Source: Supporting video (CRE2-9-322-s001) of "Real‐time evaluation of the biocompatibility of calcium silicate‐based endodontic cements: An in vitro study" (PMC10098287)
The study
The authors culture primary human periodontal ligament cells, taken from extracted healthy third molars, in medium conditioned for 3 days by set disks of endodontic cements (sealers or repair cements). They follow proliferation, confluency, viability and shape for 5 days by live-cell imaging, with unexposed cells as control.

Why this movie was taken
It shows one well of these cells over the whole test. The file does not say which medium was used; it is probably the extract of one of two sealers, TotalFill BC Sealer or Tubli-Seal, but this is unsure. Single panel: grey is the transmitted-light image of the cells (IncuCyte S3, 10x objective). Green is a fluorescent signal the text does not name, probably the viability marker that labels dead cells. Images were recorded every 3 h; the printed clock runs from 0 to 5 days. Scale bar 400 µm; field 1.75 x 1.29 mm.

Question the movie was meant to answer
How do the number, shape and viability of the cells behave over 5 days in this medium?

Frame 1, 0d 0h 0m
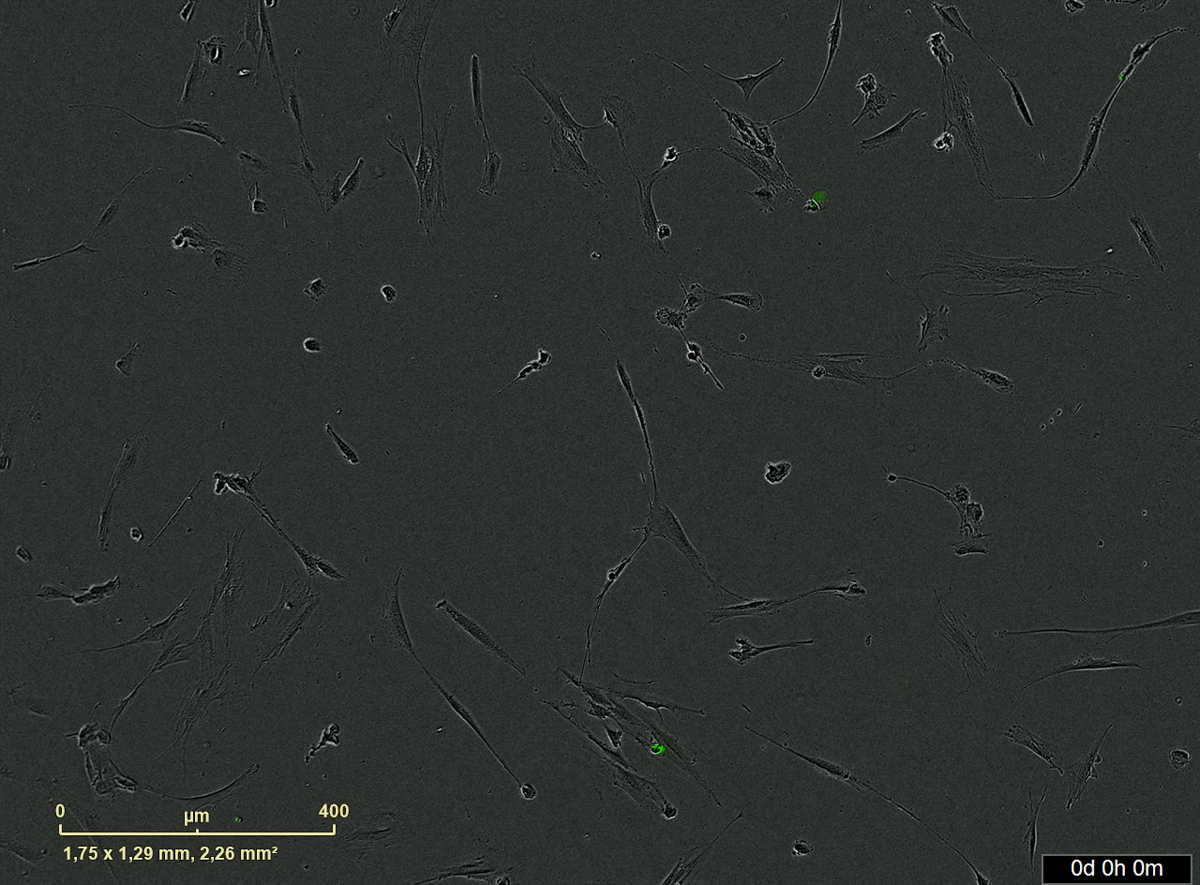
These are primary periodontal ligament cells, the fibroblast-like population, including some progenitors, that in the body makes and remodels the collagen anchoring tooth root to bone. Healthy cells grip the substrate through integrin adhesions, pull themselves into spindles with actin and microtubules, migrate, and divide until they form an aligned sheet. The experiment asks whether substances leached from a set cement disturb this. Calcium silicate materials release calcium and hydroxide, which can favour or stress cells depending on dose; zinc oxide-eugenol sealers such as Tubli-Seal can release eugenol and zinc, toxic to fibroblasts in other studies. Which extract is present here is not certain.

At the start the culture is sparse and mostly attached. Many cells are polarized spindles with long, thin processes, some reaching neighbours, and a few are broad and flat with streaks that are probably actin bundles. Open substrate remains almost everywhere, so space does not yet limit growth. Small, rounded, refractile cells and knotted clumps are scattered among them; they may be poorly attached, dividing or dying, and one frame cannot tell. The fluorescent marker, if it reports death, labels only a few spots, one on a rounded body within a cell cluster, so membrane failure is still rare.

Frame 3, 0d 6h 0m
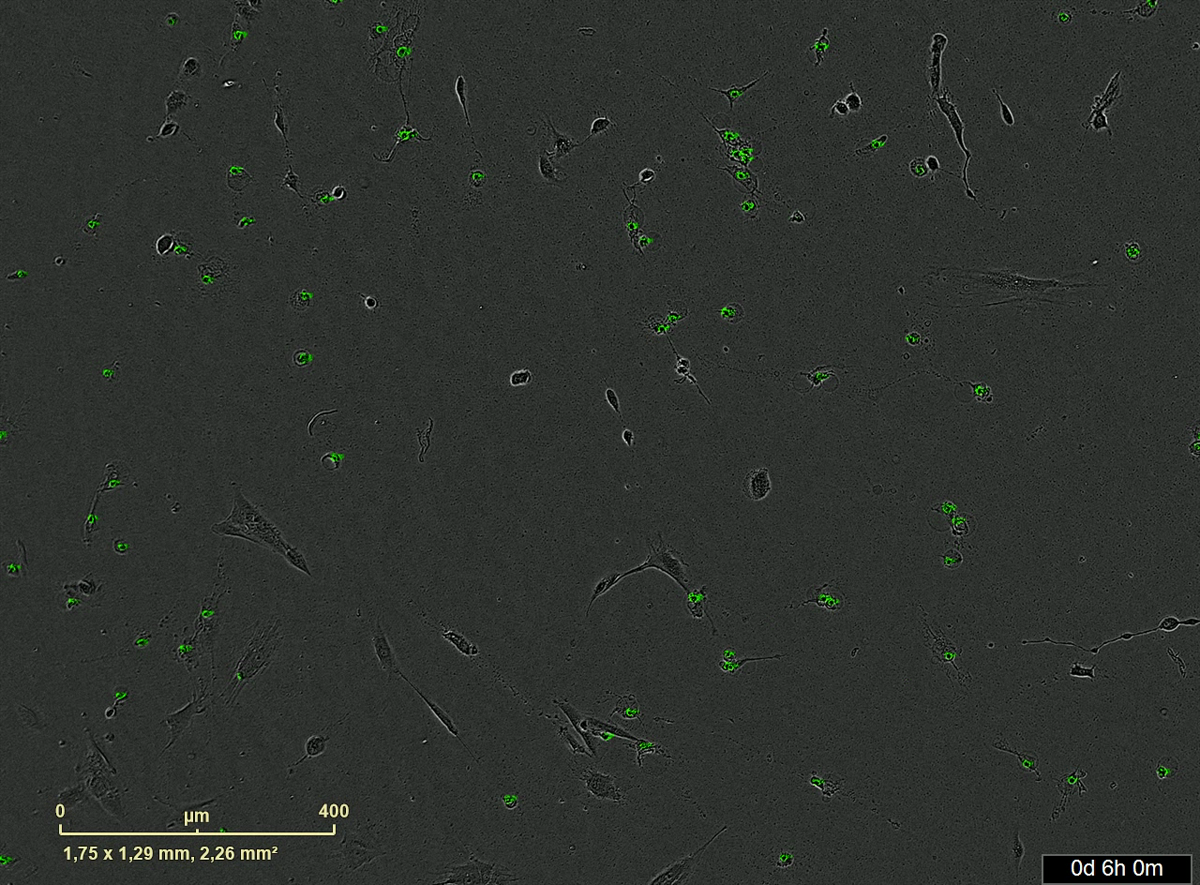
The cells are undergoing rapid, widespread injury, with retraction first and then membrane failure in many. Most of this happened in the first 3 h: long spindles pulled in or broke up, leaving beaded remnants of their processes on the substrate, and dozens of cells gained the marker. Only a few more became positive by 6 h. The signal sits in compact, nucleus-sized spots, as expected of a DNA dye entering through a leaky membrane, which supports the death-marker reading.

Thin, round blisters around several labelled cells suggest swelling and membrane detachment from the cortex, favouring lytic death, although late apoptosis can look similar. Such speed points to acute chemical stress, probably eugenol-like membrane damage or alkalinity; the movie cannot tell these apart. Some unlabelled cells have contracted, so shape loss need not mean membrane rupture, while a few spindles and broad cells remain spread. Several initially rounded or clumped cells are now labelled, making early damage more likely for those.

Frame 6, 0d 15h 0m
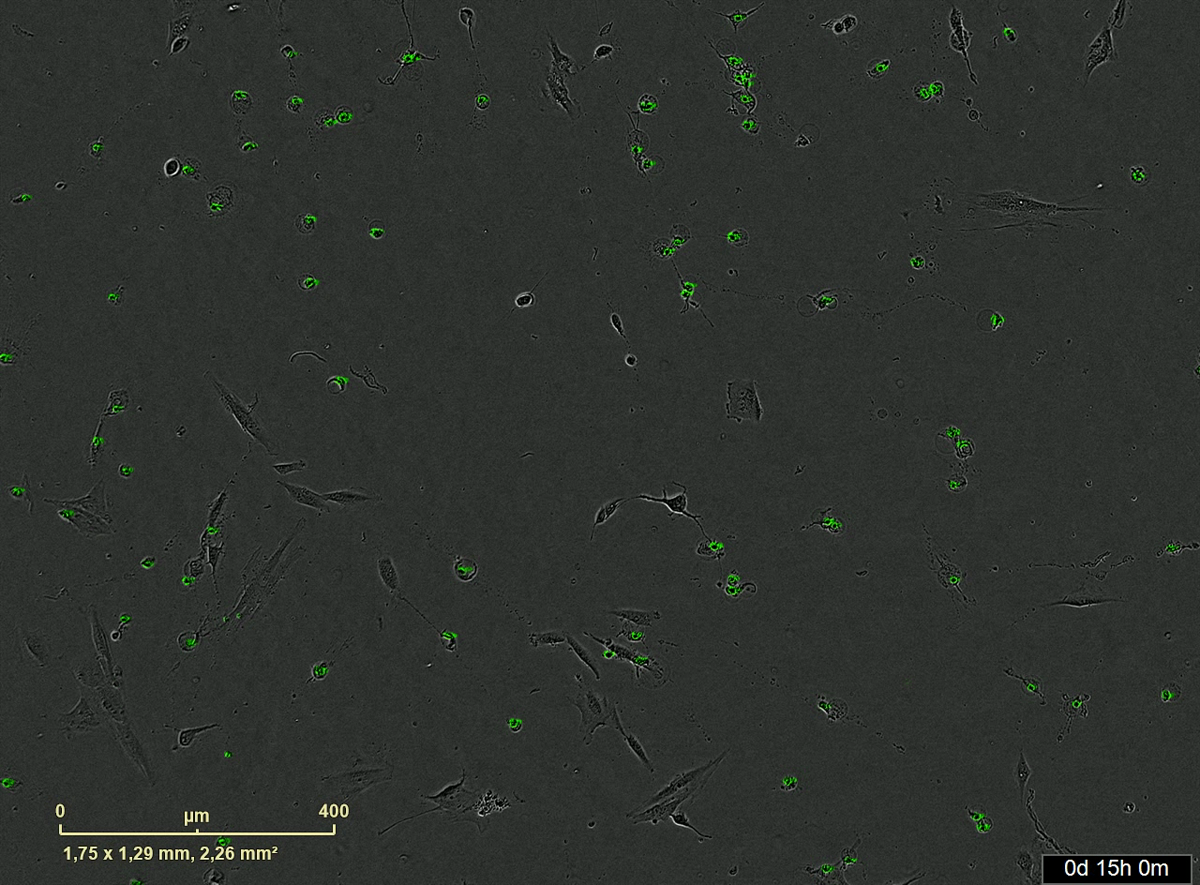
The culture is now splitting into cells that die and cells that recover. Membrane failure continues, but as a slow trickle: several rounded or blistered cells took up the marker between 6 and 12 h, and so did one long spindle after it collapsed into a ball, so being spread at 6 h did not guarantee survival. Cells already labelled stay in place as fixed remnants.

Meanwhile some contracted, unlabelled cells regain shape. One compact cell flattens into a broad polygon, and a small blocky one draws out into a two-ended spindle, so their contraction was reversible, as intact membranes suggested. This requires working actin and new adhesions, hence energy metabolism. The survivors probably tolerated or detoxified the leached substances, or the exposure weakened; the movie cannot say which. Next to the broad cells, one body rounds at 9 h and two unlabelled spindles later lie end to end: possibly a division, though 3 h sampling cannot exclude migration. Other small, compact cells remain unlabelled and unspread, their fate open.

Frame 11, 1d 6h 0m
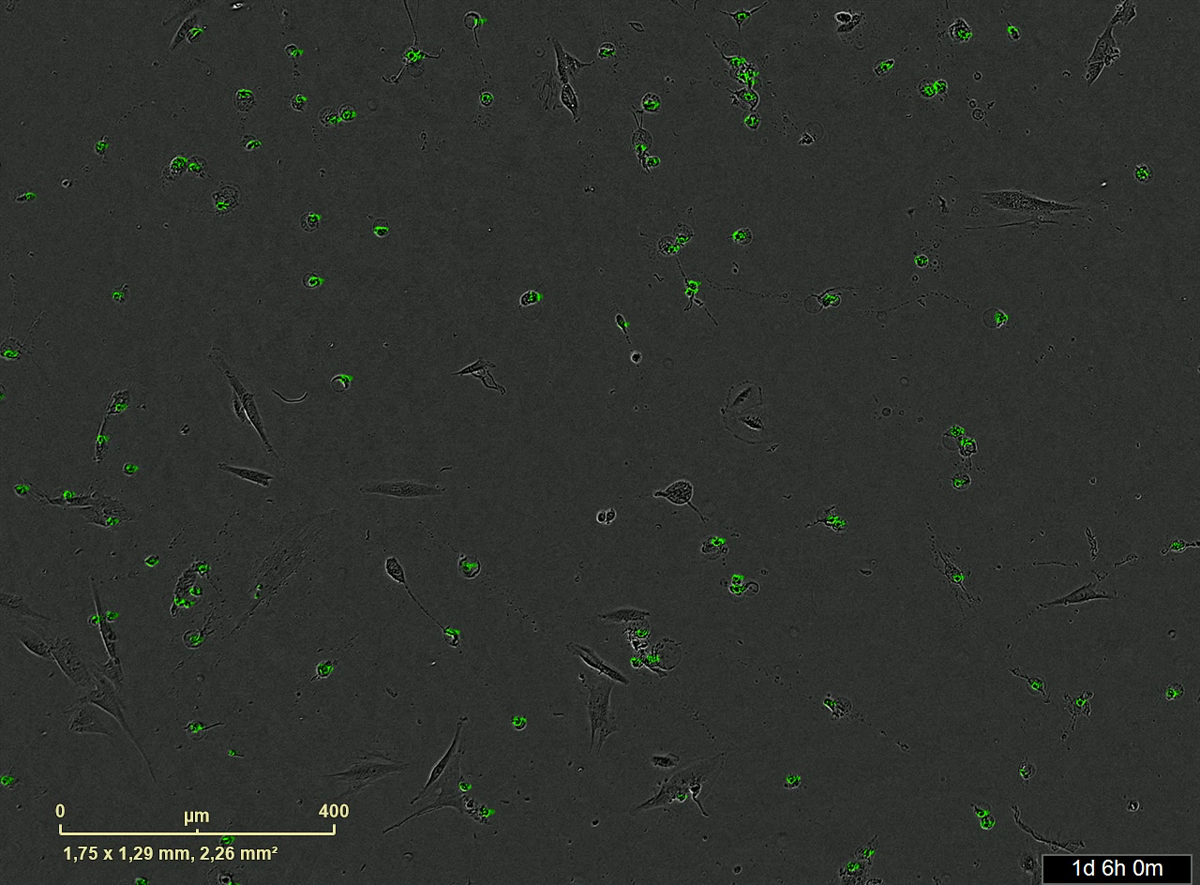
The survivors have moved from regaining shape to active migration, while death continues at a low rate. The two spindles that lay end to end part after 18 h and crawl in opposite directions, ending roughly 0.2 mm apart. This fits sister cells or contact repulsion, and requires working actomyosin and adhesion turnover. Another small cell travels farther and seems to drag a wavy remnant with it.

No clear division is added. A tight, refractile doublet at 30 h is not a newly divided cell: its two bodies already lay side by side by 9 h, and from 24 h both lose their tapered ends and round up together, which looks like joint loss of adhesion. The broad polygon compacts at 18 h and from 21 h shows two bodies inside a shared spread margin. It may have divided, but a dense ridge along its edge at 12 to 15 h could have been a second cell all along.

Several contracted cells whose fate was open, and a few spread ones, gained the marker at different times, so their membranes failed after delayed injury rather than in a second wave. Births, if any, are too few to offset the losses, and most substrate remains empty.

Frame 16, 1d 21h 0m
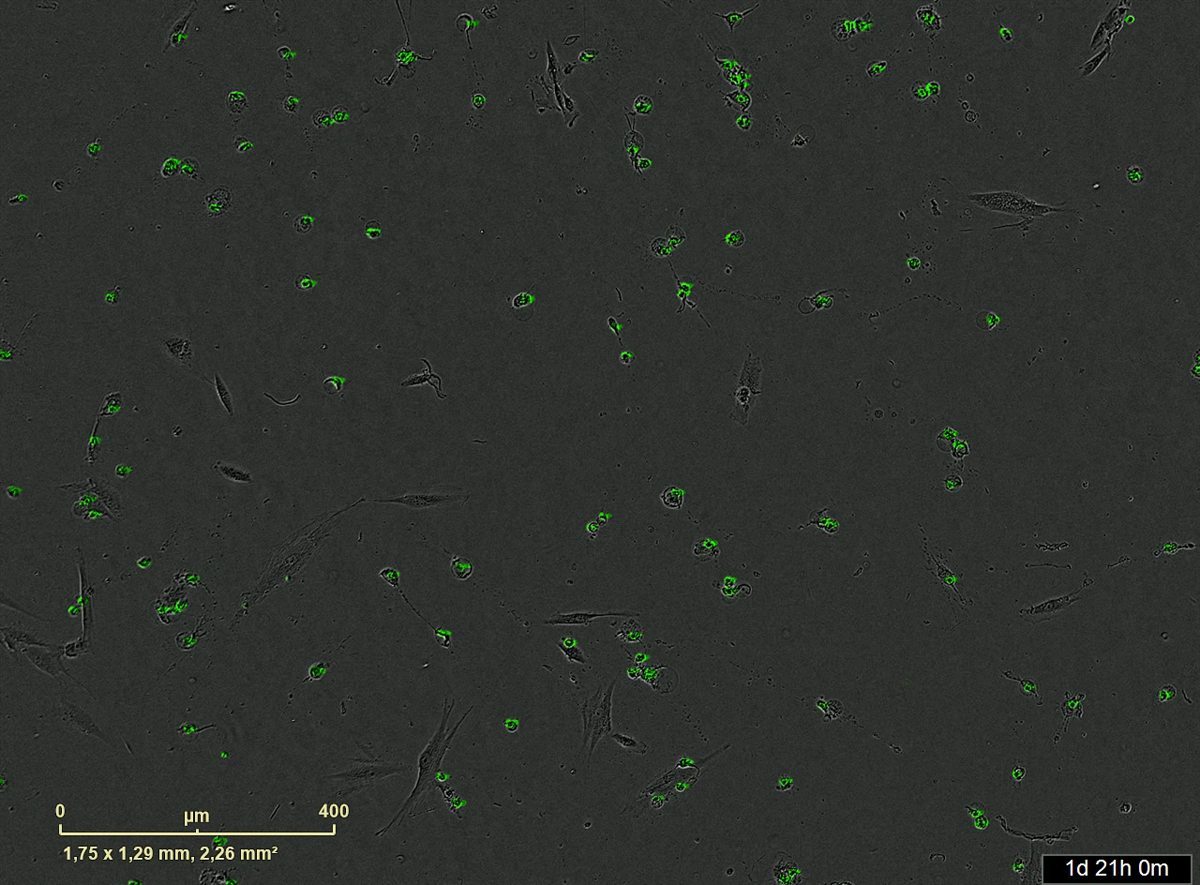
Survival is still unsettled: some cells spread and move, while others lose membrane integrity long after the first insult. The tight doublet stayed compact until 36 h, and then both bodies gained the marker by 39 h, so two neighbours that rounded together also ruptured within the same 3 h. The pair from the broad polygon now splits in fate: by 39 h one member has rounded into a refractile, still unlabelled ball on top of the other, which elongates into a streaked spindle beneath it.

The balloon-shaped cell lost its tail and became positive within 3 h, whereas the tethered cell held out until 45 h. Such scattered timing suggests that cells exhaust their ability to repair damage at different moments. Another spindle shortens to a compact, still unlabelled body, so recovered shape is not secure.

Meanwhile the streaked, broad cell at lower left lengthens and touches a neighbouring spindle tip to tip by 36 h. By 42 h the two tips are about 15 µm apart, so this first contact is brief. Other survivors lengthen as well, which requires working adhesions and cytoskeleton. These cells enlarge their own footprint without visibly rebuilding the population.

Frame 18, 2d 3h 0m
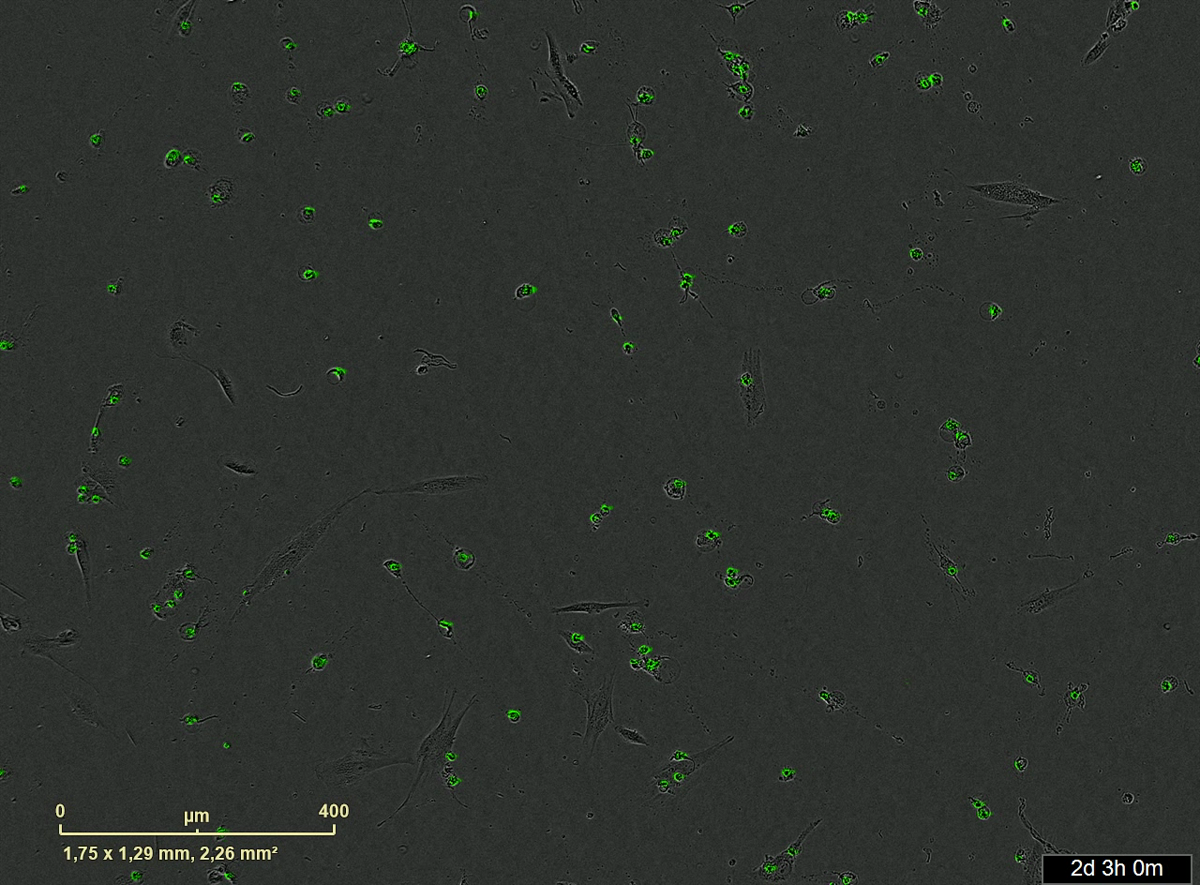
Some survivors are crawling with dead neighbours attached, so the earlier statement that labelled cells stay as fixed remnants holds only where no live cell handles them. Near the left edge, a slender spindle travels roughly 75 µm and two marker-positive bodies go with it. At the lower border, a labelled clump shifts as a spread cell lengthens from beneath it. The signal here probably belongs to corpses stuck to, or being engulfed by, living cells; fibroblasts elsewhere can take up dead neighbours, but this resolution cannot show uptake.

Recovery remains fragile. The cell tethered to the wavy remnant stretches by 2d 0h, then collapses into a small, still unlabelled ball by 2d 3h. On the streaked central cell, the ball that gains the marker by 2d 3h is the other member of the former polygon pair. It had been rounded for 12 h, so one partner died slowly while the other kept spreading beneath it. Elsewhere the spindle beside the large streaked cell lengthens. I see no convincing division, so migration and spreading still outpace repopulation.

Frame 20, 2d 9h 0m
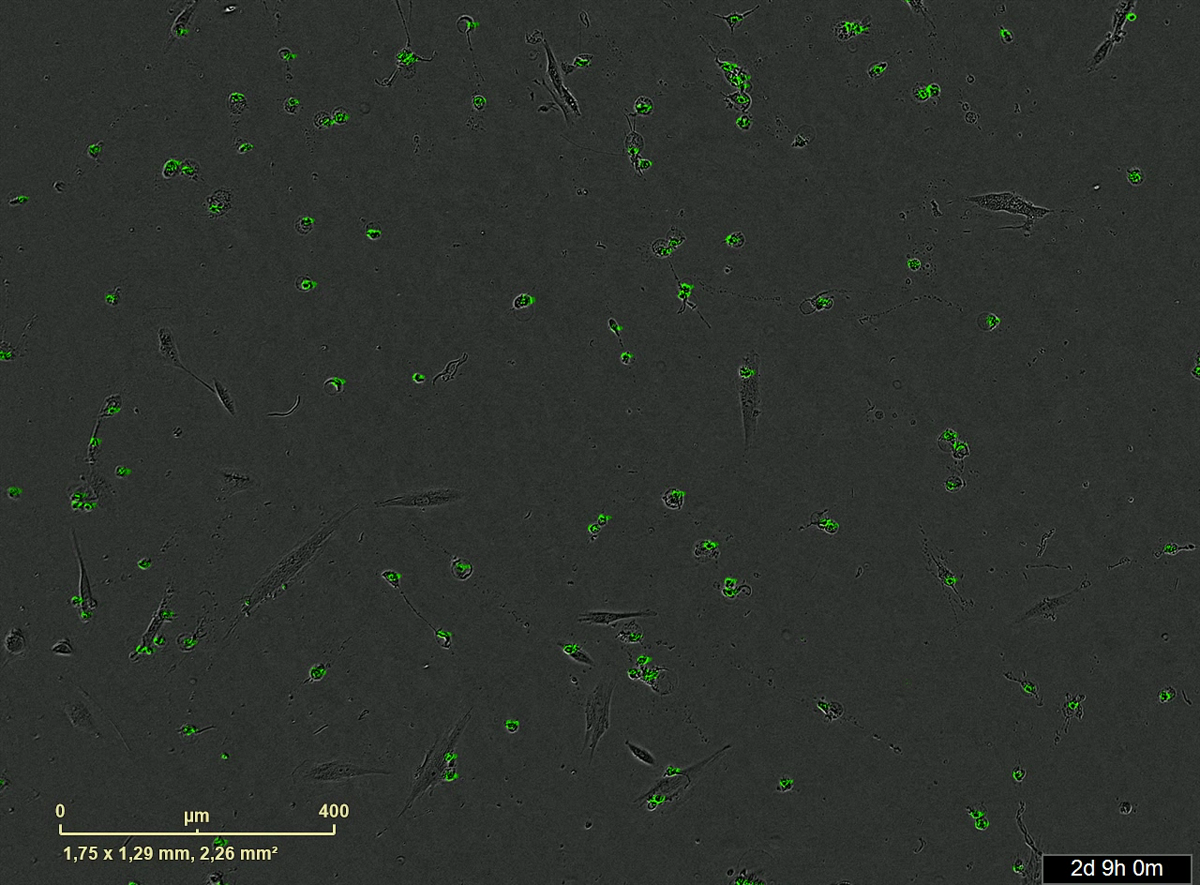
The survivors are still remodelling themselves while late membrane failure claims individual cells. The cell tethered to the wavy remnant, already a ball at 2d 3h, stays unlabelled at 2d 6h and gains the marker by 2d 9h, so its collapse preceded rupture by at least 3 h and was not a reversible pause.

Carriage of corpses gains support: the left-hand spindle switches its body to the opposite end over 6 h, leaving a thin tail, and its marker-positive bodies move with it. Nearby, a cell stretches out from a labelled clump and drags the dead along. Attachment or uptake would both explain this.

The curled cell beside a spindle extends by 2d 6h and touches it end to end, while the small dense spindle flattens thinly, so adhesion and actin still work. At the left edge two unlabelled cells, bridged at 2d 6h, separate and become compact. This is probably retraction; rounding for mitosis remains possible for one. I see no convincing division.

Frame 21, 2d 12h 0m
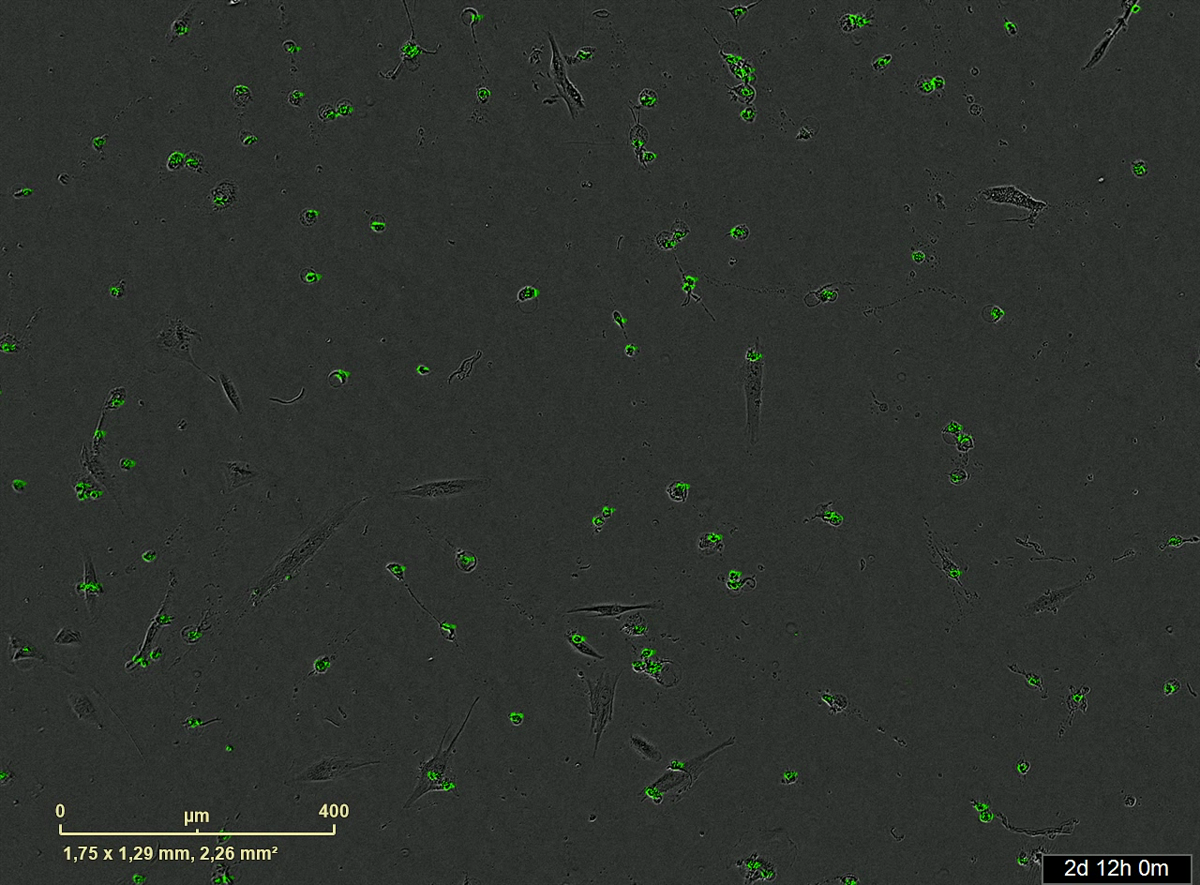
The surviving cells are spreading and repositioning over this interval, with little new membrane failure. The upper cell of a bridged pair at left fans out into a broad sheet, the small dense spindle near the lower centre flattens further, and the spindle above it thins and lengthens at both ends. These changes require active actin protrusion and new adhesions. Spreading is not uniform: the granular cell at upper right pulls in but stays unlabelled.

At the left edge, both compact cells respread without forming pairs, which favours passing retraction over mitosis. One now carries marker signal; because it has also drawn out a tail, attachment or uptake of a corpse is possible, but its own membrane failure cannot be excluded.

Handling of the dead continues. The left-hand spindle shortens and its labelled bodies move with it, while those on the lower branched cell shift from its edge to over its centre, consistent with, but not proof of, uptake. I see no convincing division.

